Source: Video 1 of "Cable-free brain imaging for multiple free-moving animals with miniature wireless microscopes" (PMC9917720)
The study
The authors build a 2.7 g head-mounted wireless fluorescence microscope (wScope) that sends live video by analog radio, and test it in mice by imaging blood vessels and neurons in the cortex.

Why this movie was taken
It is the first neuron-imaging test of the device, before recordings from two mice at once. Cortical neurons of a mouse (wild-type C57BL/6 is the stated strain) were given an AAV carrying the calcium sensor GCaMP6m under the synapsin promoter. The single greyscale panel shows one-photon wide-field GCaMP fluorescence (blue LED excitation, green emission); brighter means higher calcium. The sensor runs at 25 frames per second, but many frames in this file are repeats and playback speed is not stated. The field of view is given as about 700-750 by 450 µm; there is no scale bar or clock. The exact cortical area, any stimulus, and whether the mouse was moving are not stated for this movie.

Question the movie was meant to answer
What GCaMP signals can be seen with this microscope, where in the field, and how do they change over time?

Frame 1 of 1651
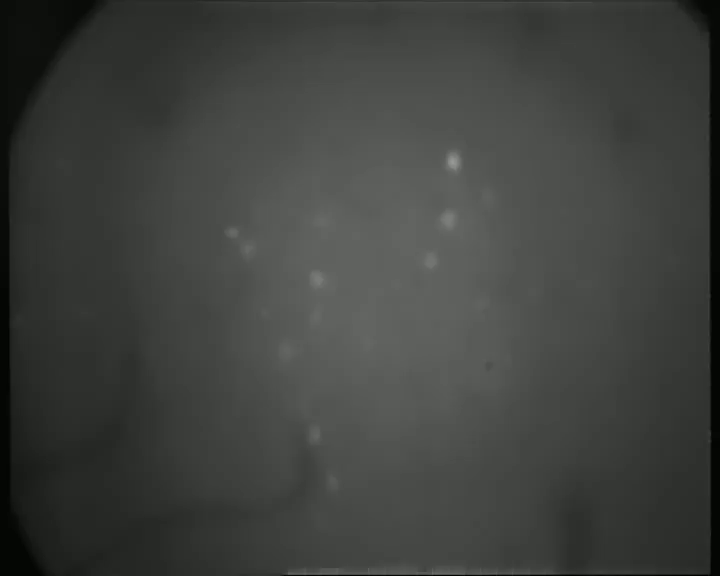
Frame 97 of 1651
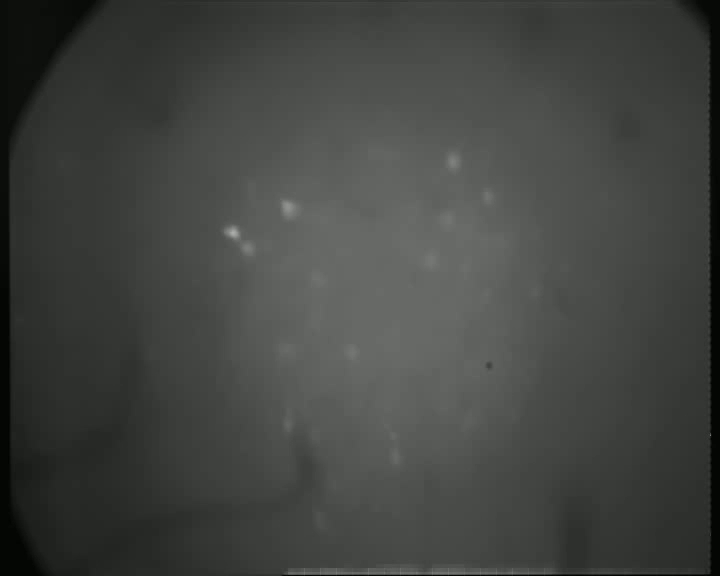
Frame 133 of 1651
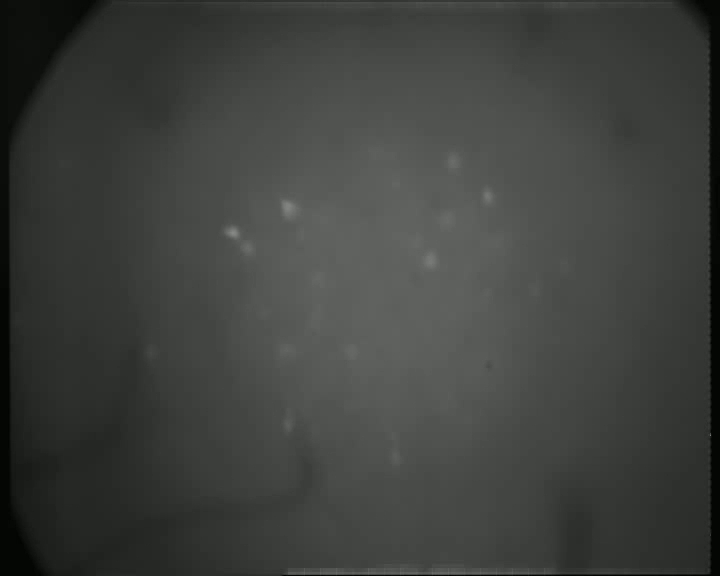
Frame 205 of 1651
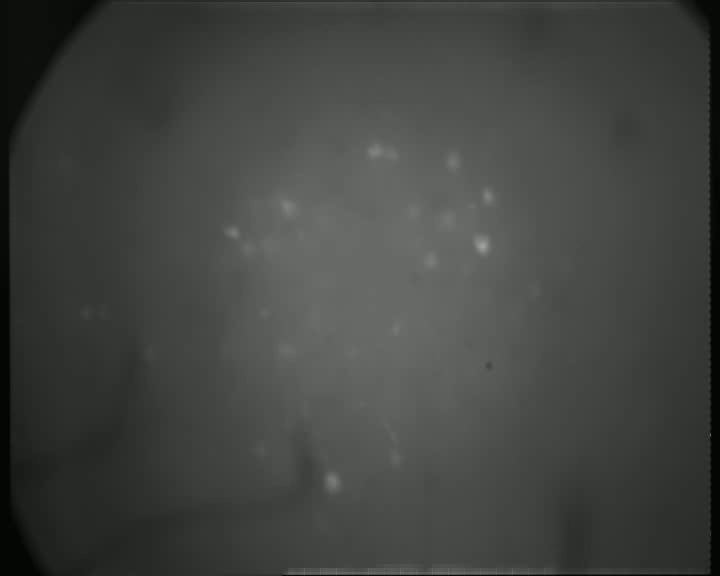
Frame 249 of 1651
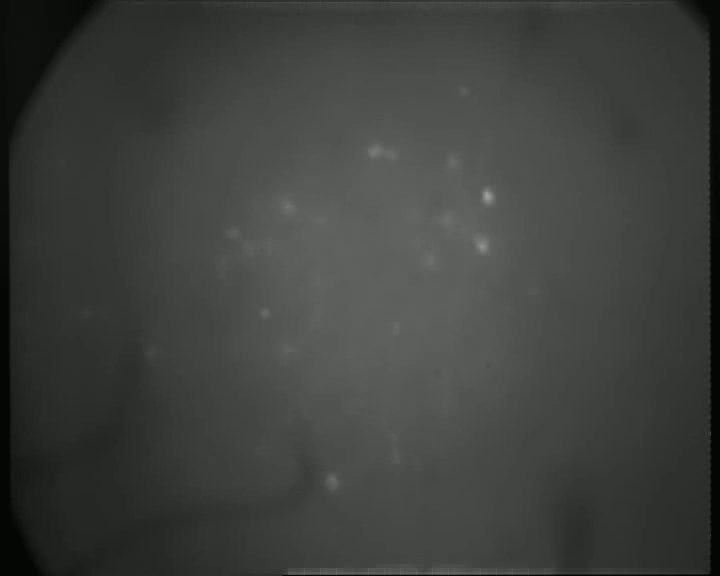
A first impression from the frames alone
Active somata form a ring around a glowing core with few bright cells. Across the contact sheets, nearly every neuron that becomes one of the brightest lies around the rim of the diffuse glow. The core, where the glow is strongest, shows only faint, brief somata (for example frames 189, 518, 660). The notes describe cells as scattered through the central cortex and do not comment on this gap. Possible causes are dense labelled neuropil hiding somata at the AAV injection centre, over-expressing or damaged cells that respond poorly, lens field curvature that focuses a ring, or a genuinely quieter core. They have different consequences: if expression hides or silences the core, the movie under-samples the most strongly infected cortex.

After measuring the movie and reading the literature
No clear ring around the glowing core
In one mouse brain movie the active neurons looked as if they ringed the bright centre, but after the glow is subtracted the centre holds about as many active cells as its area predicts (14 of 72, 15 expected), with similar flashes, so the ring is mostly where a few very bright cells happen to sit.

A calcium movie of mouse cortex shows a broad glow with neurons flashing on it. The first reader saw the bright neurons as a ring and the glowing core as nearly empty, and asked whether heavy labelling hides or silences it. The decisive tests of cause, refocusing and histology, cannot be run. What can be tested is whether the ring exists.

After removing the slow background I mapped the strongest transient at each position. Of 72 active cells within 175 pixels of the glow centre, 14 lie in the core (within 80 pixels), against 15.0 expected from area. Their transients match the rest: relative size 0.122 against 0.120, duration 58 against 60 frames. So the core is neither empty, faint nor brief. Two core or core-edge cells together lead 103 of 551 frames.

Why did it look like a ring? One flank cell is the brightest in 197 of 551 frames. Of the eight strongest cells, one lies within 70 pixels of the centre, where chance predicts 1.1. That the glow lowers contrast for the eye is inferred, not tested.

Some results lean the other way. If the circle is centred on the cells instead of the glow, and the core widened to 100 pixels, relative transients are smaller inside (0.110 against 0.136, p=0.02) and summed amplitude is low (shuffle p=0.025, uniform p=0.11). That is one of six settings, unadjusted, its cell count is as expected (24 against 24.2), and centring on the cells favours a ring. There is also an off-centre gap among the twelve strongest cells (p 0.035-0.06), gone at thirty, and the brightest cell is within 60 pixels in 8.0% of frames against 11.8% of area.

The methods can find an effect: planted transients in the core were recovered as well as outside, and halving core amplitudes was detected in 82% of runs. Halving core cell number would be found only 67% of the time, so a weak deficit remains possible. The proposed causes gain little support: cells are not sharper at the rim, and diffuse fluctuation is similar in the core.

The paper does not discuss layout. Fig. 4 gives the same impression; Fig. 5b, other mice, shows scattered clusters. The nearest opened paper describes uneven signal near AAV injections. For this one movie, I conclude that the ring is mainly an impression made by few bright cells.

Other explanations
1. Glow hides core somata from detection. Against: synthetic 16-level transients in blank core pixels were all recovered (median 9.6 against 9.4-9.9 outside); 8-level ones passed threshold in 52% against 28-76%. This tests noise and bit depth, not tissue scatter. 6%.

2. Over-expressing or damaged core cells. For: uneven AAV delivery is known; lower dF/F in the cell-centroid setting. Against: glow-centred dF/F and duration are equal. Nuclear filling cannot be tested here. 5%.

3. GRIN field curvature focusing a ring. Against: spot width is 9.9, 9.9, 10.4, 10.6, 11.0 px outward, not sharper at the rim (rho 0.18, p=0.10 about the glow; 0.32, p=0.0016 about the cell centroid). A refocus series, the decisive test, cannot be run. 4%.

4. Genuinely quieter core. For: cell-frames >5 per area are 0.96 at r<60 against 1.53 at 60-100 and 1.26 at 100-140. Against: 0.78 at 140-175; without the 8 leaders 0.96, 1.06, 0.64, 0.59; diffuse fluctuation CV 4.1% against 3.7-4.3% out to 175 px. 5%.

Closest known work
PMC9899252 (passages opened), nearest: local AAV injection leaves more virus near the site and may make signal uneven across the field; over-expression can harm cells. Same: local AAV, uneven glow. Differs: the passages read measure no ring.

PMC12048154 (passages opened): uncorrected GRIN lenses make cells bright in the centre, dim and blurred laterally. Same direction as the mild outward broadening here; differs: two-photon through long thin lenses.

PMC12068630 (passages opened): miniscope protocol advising titre control and a 100-200 um lens offset from the injection. Same: 1.8 mm lens practice. Differs: no distribution in the passages read.

PMC9699699 (abstract in search only): toxicity of chronic GCaMP; a lead.

Five searches found no report of a ring of active cells around a GCaMP core. Nothing is left as new, because the ring itself is not shown.

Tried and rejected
Binomial counts at three centres, core radii 50-90 px and three thresholds: smallest p 0.084. Split halves: top 10/20/30 cells within 80 px were 1/4/7 and 2/3/7, expected 2.1/4.2/6.3. Positive controls: an 80% core depletion is found in over 99% of runs with 91 cells, 92% with 59, 45% with 20; planted dimming of core cells to half is found in 82% of runs, to 0.3 in 99%, with 3% false alarms. Dark dust-like speck at (489,363) excluded. A check, a first injection script, gave no output and was replaced by a check. Not possible here: refocus series, two-photon or histology.

